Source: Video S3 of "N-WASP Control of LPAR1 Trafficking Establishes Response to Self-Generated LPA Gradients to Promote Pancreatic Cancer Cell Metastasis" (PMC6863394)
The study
The authors use cell lines from mouse pancreatic ductal adenocarcinomas to ask how the actin regulator N-WASP and the lysophosphatidic acid (LPA) receptor LPAR1 relate to cell migration and tumour spread. LPA is a signalling lipid present in serum.

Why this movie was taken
To test LPAR1 depletion in a chemotaxis assay. Cells on fibronectin-coated glass, serum-starved overnight, sit in Insall chambers with a 20% FBS gradient; which side holds the serum is not stated. Greyscale transmitted-light images, no fluorescent marker shown. Five panels; the black areas are empty. Top row: 15N cells (N-WASP-deleted tumour line with GFP-N-WASP put back), siCTRL left, siLPAR1 (siRNA pool) right. Middle row: KPC cells (Kras G12D, p53 R172H, N-WASP intact), siCTRL left, siLPAR1 right. Bottom row: KPC CRISPR lines, from left CTRL, LPAR1_2 and LPAR1_3 (two LPAR1 guide RNAs), making seven panels in all. One image every 30 min for 48 h; clock printed. Scale bar length not given.

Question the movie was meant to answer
How do cells with and without LPAR1 depletion move in a serum gradient, in direction and in speed?

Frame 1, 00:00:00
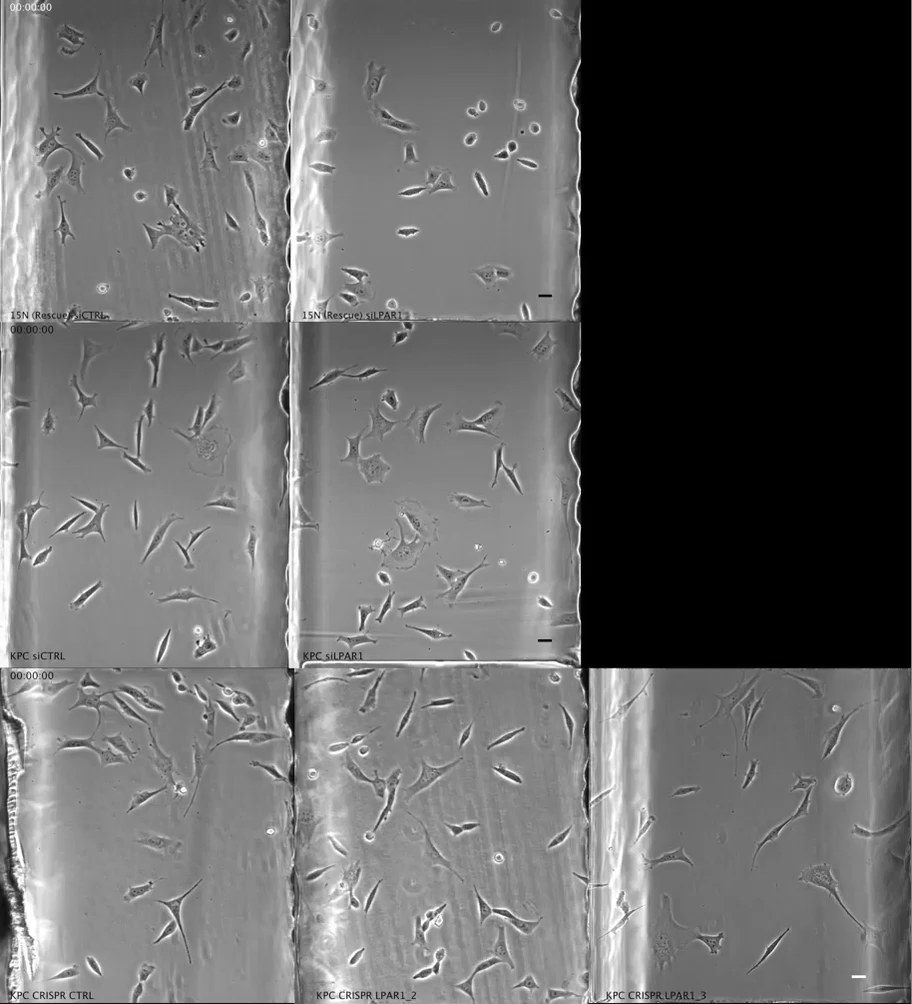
These pancreatic tumour cells crawl singly over fibronectin: integrins grip the substrate, actin polymerisation pushes the front out, and myosin contraction brings up the rear. Serum across the chamber bridge offers a directional cue. LPA in serum binds LPAR1, a G-protein-coupled receptor that in other cells signals through Gi and G12/13 to Rac and Rho, so a cell sensing more LPA on one side can bias its protrusions that way. In melanoma cells, blocking this receptor abolished or reduced chemotaxis to serum while treated cells kept similar track lengths (PMC4196730). N-WASP, which activates the Arp2/3 complex, could act in protrusion or in receptor trafficking. Removing LPAR1 tests whether these cells lose steering, lose speed, or both, since other serum factors could still drive movement.

At time zero the cells are attached, sparse and mostly solitary, so contact guidance by neighbours should be limited outside a few clusters. Most are mesenchymal spindles or have several processes, and a few are broadly spread with thin lamellae. Their long axes point in many directions in every panel, with no shared polarity yet, as expected after starvation and before a gradient has acted. LPAR1-depleted KPC cells spread and elongate much like controls, so normal receptor levels are probably not needed for adhesion, though nothing here reports how much receptor remains. The 15N siLPAR1 panel has more small, rounded cells, perhaps from poorer spreading or transfection stress. One still cannot show migration.

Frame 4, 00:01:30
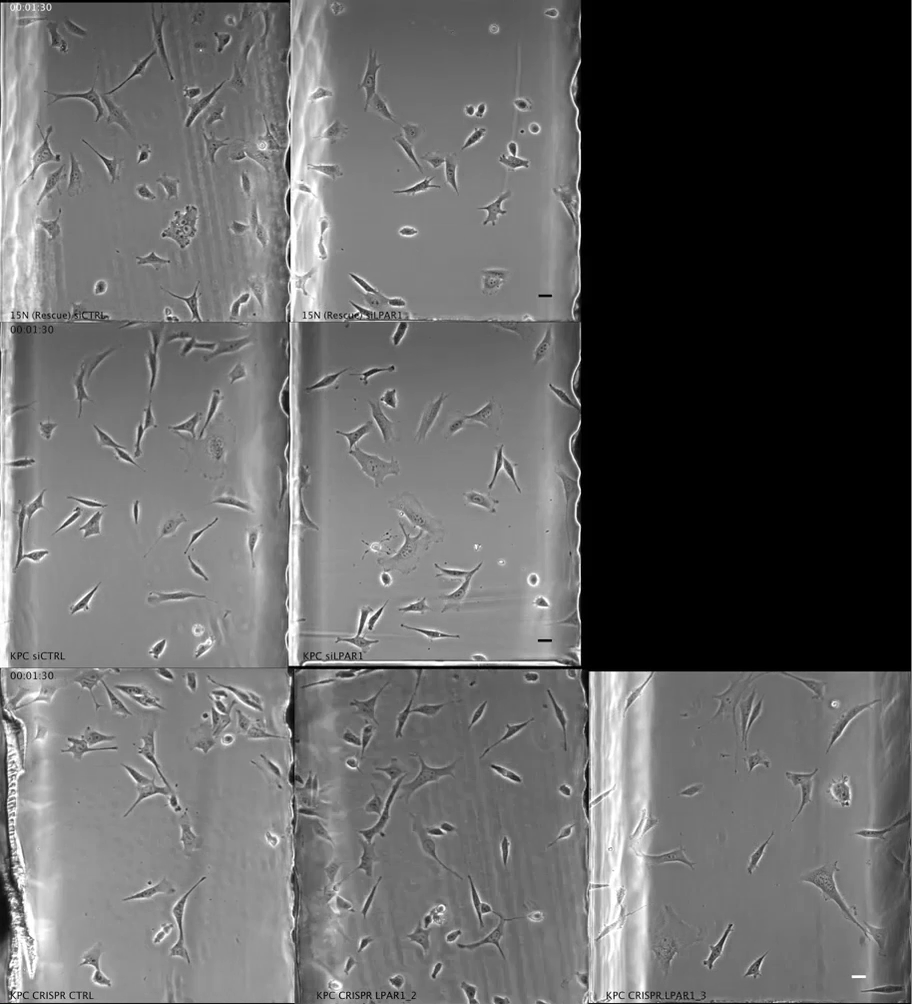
The tumour cells are remodelling and crawling in short, uncoordinated steps, probably by extending competing protrusions and then retracting those that lose adhesion. Spindles shorten, swing round or put out new processes, and touching cells part, as in a control KPC pair and in a pair of LPAR1_3 cells, while broadly spread cells barely move. LPAR1-depleted cells keep changing shape and shifting position, so losing the receptor has not stopped motility. No panel yet shows a shared heading, not even the controls. The gradient may still be forming, or the starved cells may need longer to polarise; 90 minutes cannot separate steering from speed.

Several small, rounded 15N siLPAR1 cells have flattened and grown processes, which weakens my suggestion of lasting poor spreading or transfection stress; some were probably only slow to spread. One KPC CRISPR CTRL spindle rounded up and became a tight pair, probably by dividing, so the starved cells have not all left the cell cycle.

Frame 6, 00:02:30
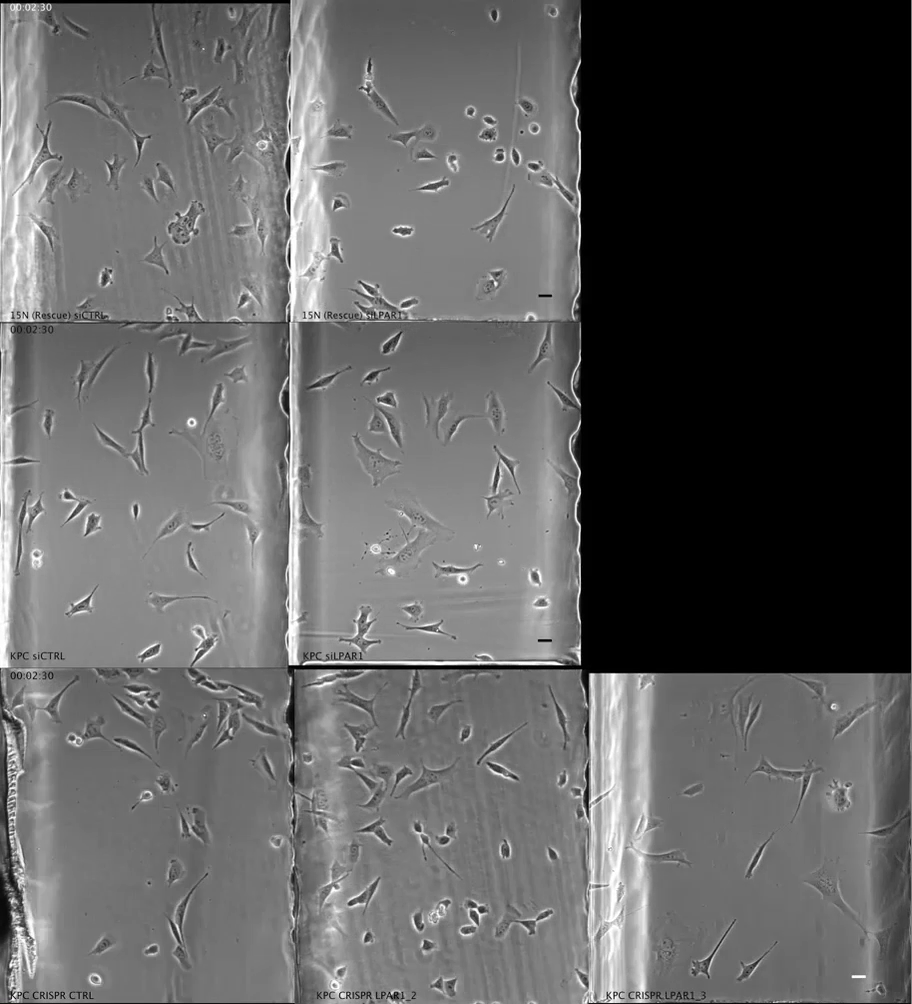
The cells are still exploring rather than chemotaxing: they keep swapping protrusions and breaking contacts without settling on a common direction, with or without LPAR1. In the KPC CRISPR CTRL panel a chain of touching cells has come apart, and one cell has pulled in to a compact body with a short tail, as expected when contraction outpaces adhesion. Depleted cells repolarise too. A many-armed 15N siLPAR1 cell has become elongated with one long process, and an LPAR1_3 cell has stretched out to meet its neighbour. The machinery for polarity therefore still works without normal LPAR1 levels, though residual receptor cannot be excluded.

Proliferation adds to the shape changes. Near the bridge edge, a KPC siCTRL cell rounded up and within 30 minutes became a tight doublet, very probably by mitosis. Two KPC siLPAR1 cells have also rounded, possibly for the same reason. Several 15N siLPAR1 cells remain or have again become compact, so the spreading I described earlier was only partial.

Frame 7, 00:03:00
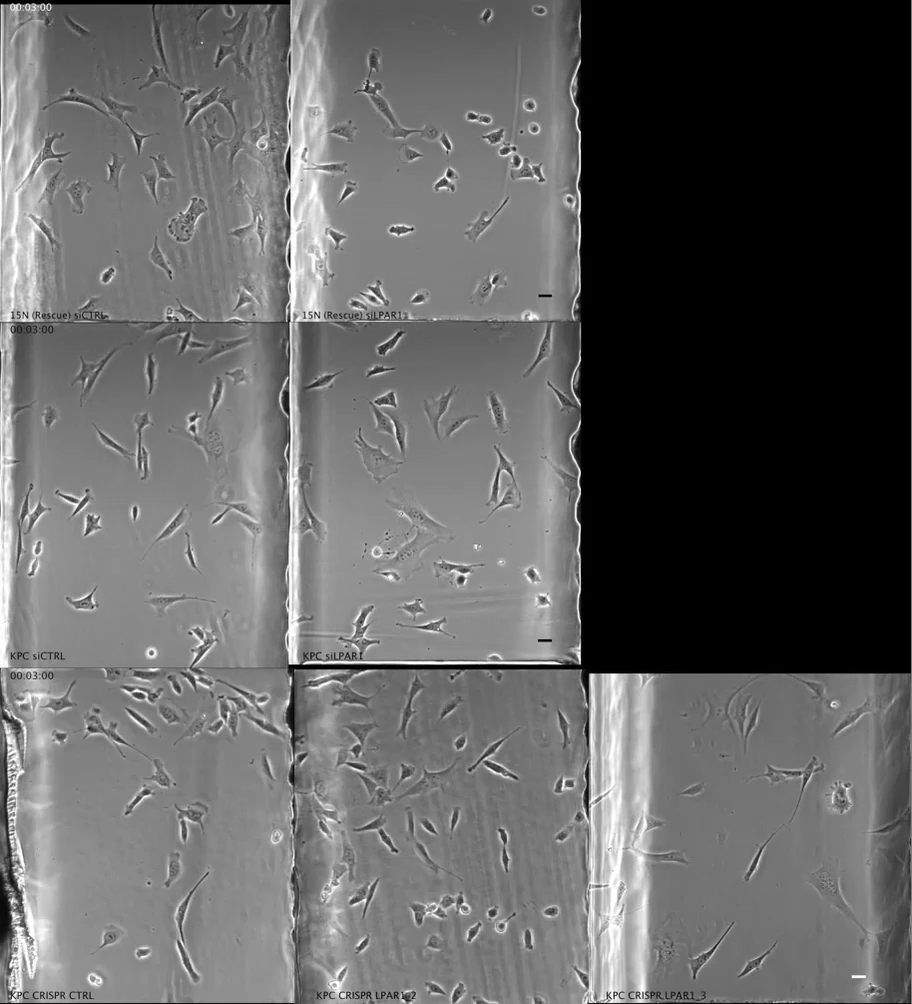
The cells are still taking short, variously directed steps, with no shared heading in any panel, so both the protrusion cycle and division remain easier to see than steering. The KPC siCTRL doublet beside the bridge edge has separated into two small, elongating cells, which strengthens the mitosis reading: daughters rebuild adhesions and resume spreading within about half an hour. A second KPC siCTRL cell, rounded beside a broadly spread one half an hour ago, is now a doublet, very probably another division. A third has gone from an attached spindle to a bright sphere, probably entering mitosis, although detachment would look similar.

Contraction in the KPC CRISPR CTRL cell with the short tail was reversible, because it has already stretched out again. LPAR1-depleted cells show similar plasticity: compact LPAR1_2 cells have drawn out into spindles, and an LPAR1_3 cell has extended a long, thin process to a spindle below it. Making and lengthening protrusions therefore does not obviously depend on normal LPAR1 levels. Many 15N siLPAR1 cells remain compact, so that population may still be less spread.

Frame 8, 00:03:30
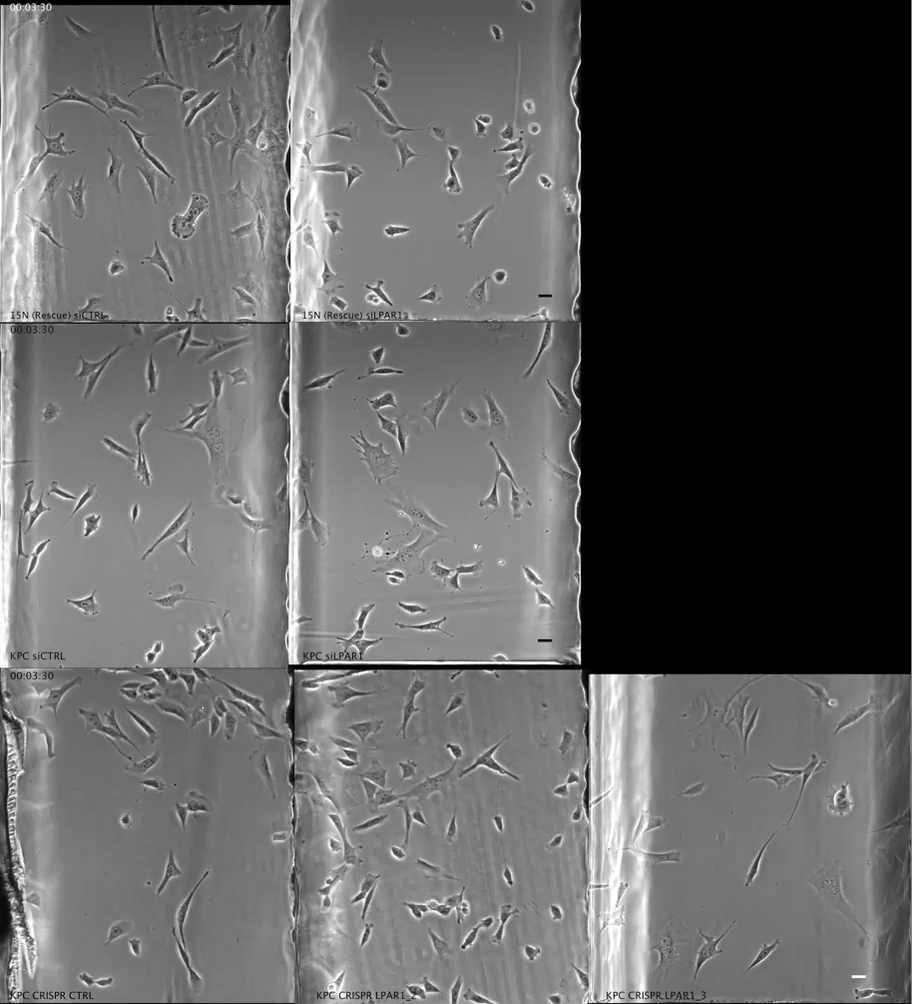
The tumour cells are still exploring and dividing, with no common heading in any panel. The KPC siCTRL sphere beside which I left detachment open has become a tight doublet, so it was very probably in mitosis. The earlier daughters by the bridge edge are now thin spindles, still close together. A KPC siLPAR1 cell has also become a side-by-side pair, probably by dividing, so low LPAR1 does not evidently block proliferation.

Polarity remains easily redirected. A long-tailed KPC siCTRL cell has pushed a broad lamella out from the flank of its body while keeping its tail, probably through local Rac and Arp2/3 activity starting a competing front. Depleted cells also spread: compact KPC siLPAR1 cells near the bridge edge and clustered LPAR1_2 cells have flattened or drawn out, as have several 15N siLPAR1 cells, further weakening the idea of a lasting spreading defect. LPAR1_3 cells keep their long process with little net displacement, but half an hour in so few cells says little about speed.

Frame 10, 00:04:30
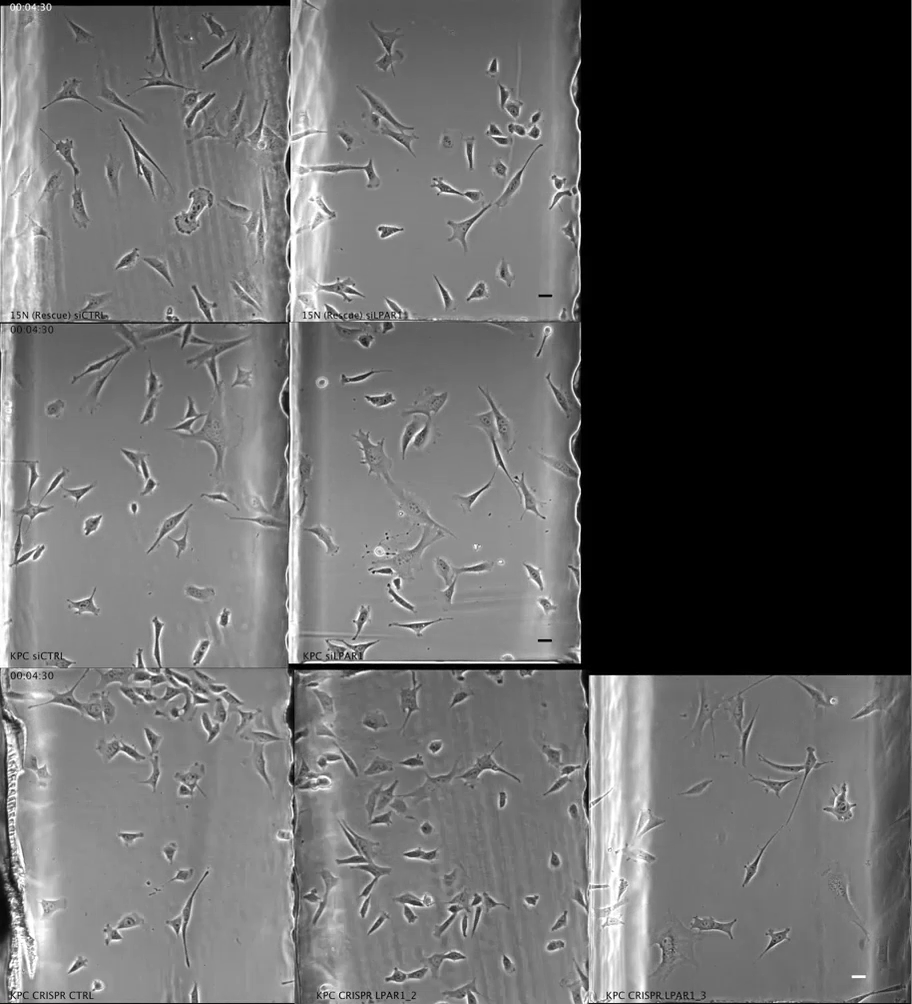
The tumour cells are still dividing and resolving competing protrusions rather than chemotaxing; no panel shows a common heading. In KPC siCTRL, the cell with both a long tail and a flank lamella now has only a short, broad body. The body shifted toward the tail's far end as the tail disappeared, so actomyosin probably reeled it in, and what I called a tail may have been an anchor the cell was pulling on.

A KPC CRISPR CTRL spindle rounded and split within about 30 minutes, and 30 minutes later both daughters were flattening apart, which argues against death. An LPAR1_2 cell near the bridge edge became a sphere and then a tight pair, probably by mitosis, adding to the evidence that depletion does not block division. A KPC siLPAR1 spindle has also rounded up, through either mitosis or detachment.

Depleted cells still repolarise: the branched KPC siLPAR1 group has rearranged, and several compact 15N siLPAR1 cells have elongated, though one cluster remains compact. LPAR1_3 cells change shape with little net displacement.

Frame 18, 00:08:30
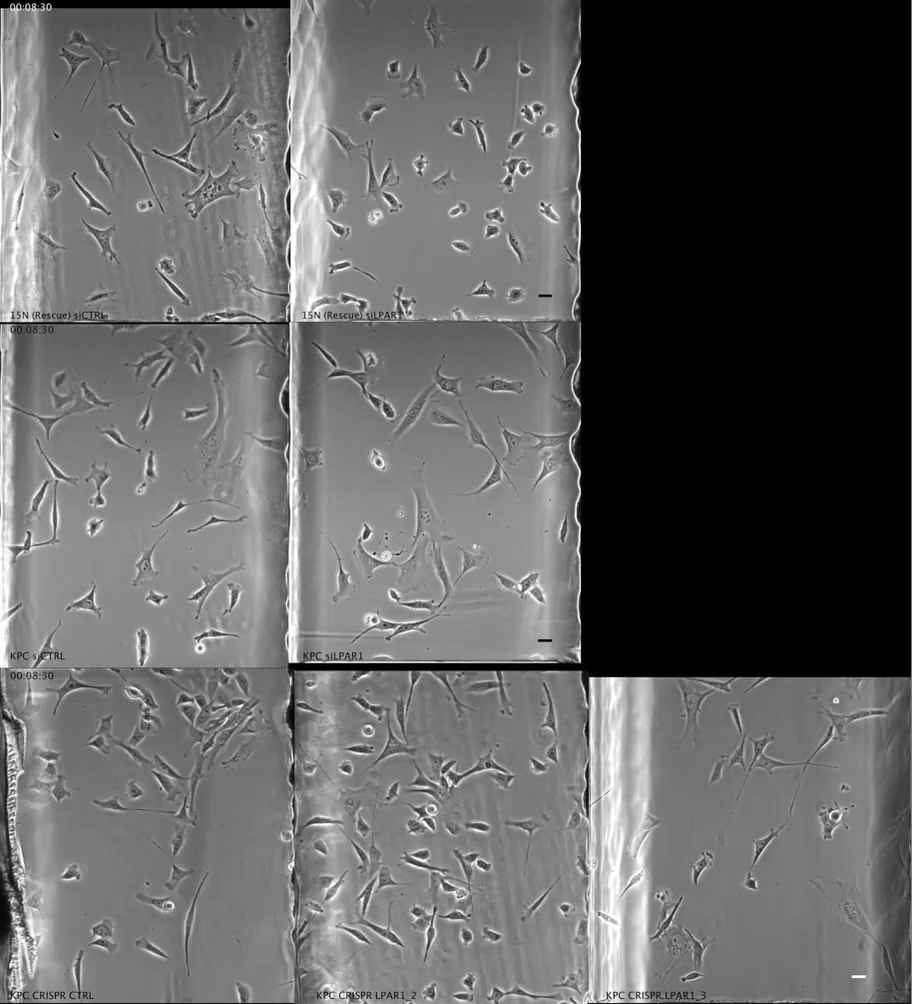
The cells have had four hours to respond, yet no panel shows a common heading. The clearest collective change is in KPC CRISPR CTRL, where cells below the crowd lined up step by step into a chain, and the crowd itself now contains a bundle of parallel spindles. Neighbour contact probably guides them, although a faint streak on the substrate runs along the same path. I would not read this chain as chemotaxis.

The two 15N panels now differ more in shape. Control cells are mostly elongated or branched, while siLPAR1 cells are largely small and compact, and the two long cells seen earlier are gone. I was too quick to say the spreading defect was fading; weaker Rho- or integrin-dependent spreading, or transfection stress, could explain it. KPC siLPAR1 cells remain long and spread, so the effect is not general.

Several LPAR1_2 cells are rounded, some probably for mitosis, though at least one has stayed refractile for about two hours, longer than a normal mitosis. The many-armed LPAR1_3 cell drew in its arms, was a sphere at 7:00 and two refractile bodies at 7:30. One has since flattened while the other stays round on top of it, very probably daughters respreading out of step, so this line can still divide.

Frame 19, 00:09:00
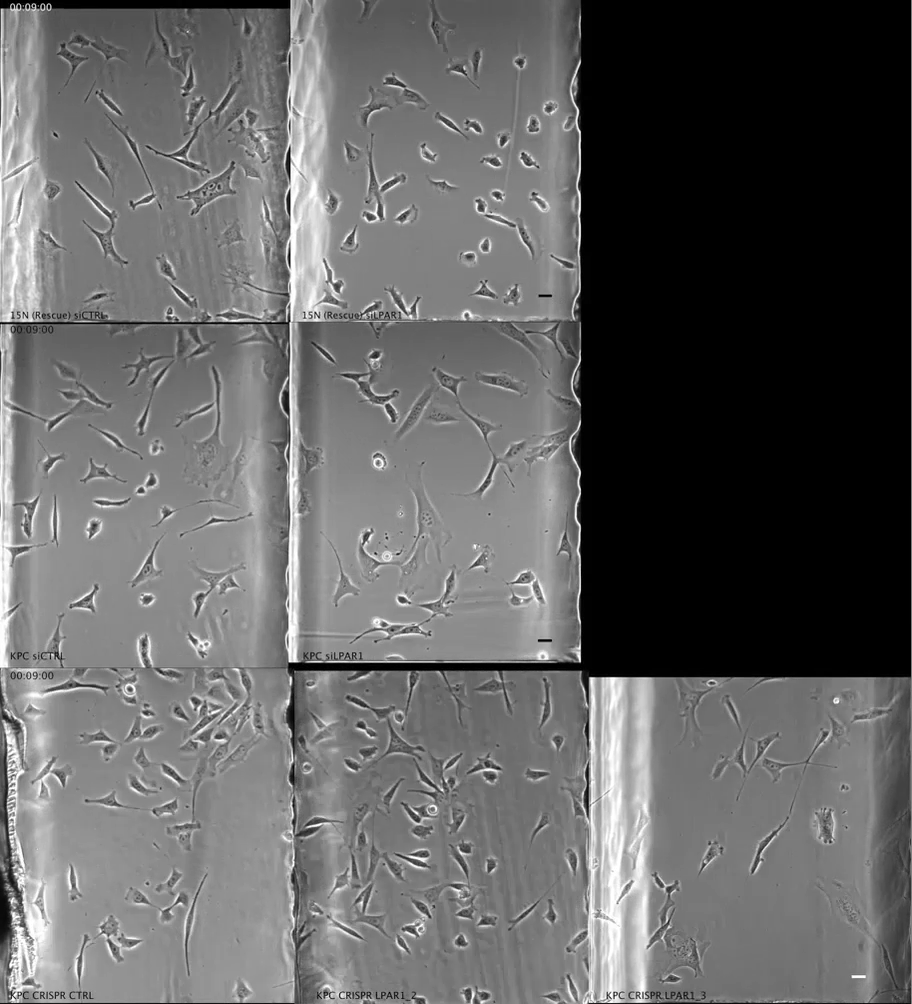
The tumour cells are still exploring without a shared heading, and the control alignment I described has proved short-lived. In KPC CRISPR CTRL, the lower chain has opened into separated or loosely touching cells, and the crowd has loosened, although some parallel spindles remain. Adhesions between these mesenchymal cells are probably weak enough for contraction and fresh protrusions to pull neighbours apart.

An LPAR1_2 sphere near the bridge edge has become a dumbbell in place, as expected at cytokinesis, so these cells can still divide with the receptor targeted. The rounded LPAR1_3 daughter has now flattened, and it and its sister form one compact oval with spiky ends and no visible boundary between them. Both are probably rebuilding adhesions through short protrusions before either has chosen a front.

Many 15N siLPAR1 cells remain small, yet some have elongated and several appear to have moved further than the long 15N controls, many of which barely shifted. Poorer spreading therefore need not mean slower movement, though half-hour gaps make identities uncertain.

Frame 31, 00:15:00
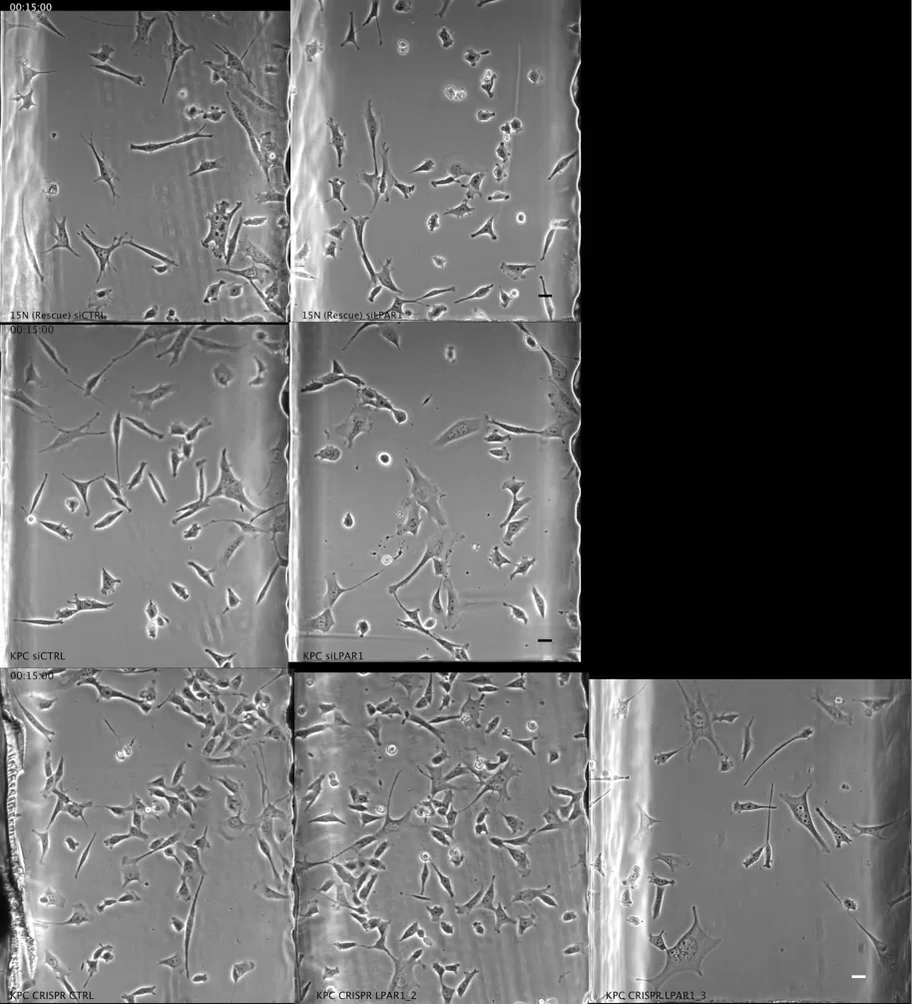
The KPC CRISPR CTRL cells are dispersing from their crowded corner into the open middle of the bridge, and dividing as they go. By 15 h they have filled ground that was nearly empty at 9 h. They show no net drift across the bridge, so I would not call this chemotaxis to the supplied serum. Random walking into free space would explain it; melanoma cells also disperse by breaking down LPA and climbing the gradient they create (PMC4196730), which might apply here.

KPC siCTRL cells, by contrast, now share a weak bias: tracked cells shift toward one bridge edge by about 15% of the path they travel. KPC siLPAR1, LPAR1_2 and LPAR1_3 cells lean the same way by 10–18%, so this bias does not yet separate control from depleted cells.

LPAR1_2 cells have become denser, with many bright spheres, so proliferation continues, probably aided by serum after starvation. The LPAR1_3 oval separated into two parallel spindles by about 10 h, as expected of daughters, while the broad cell near the bridge edge has spread a wide lamella almost in place.

One KPC siLPAR1 cell has stayed spherical and stationary for six hours, too long for normal mitosis, so it is probably arrested or dying. Among 15N siLPAR1 cells, some have become long spindles while others remain round, making a mixed population more likely than a uniform spreading defect.

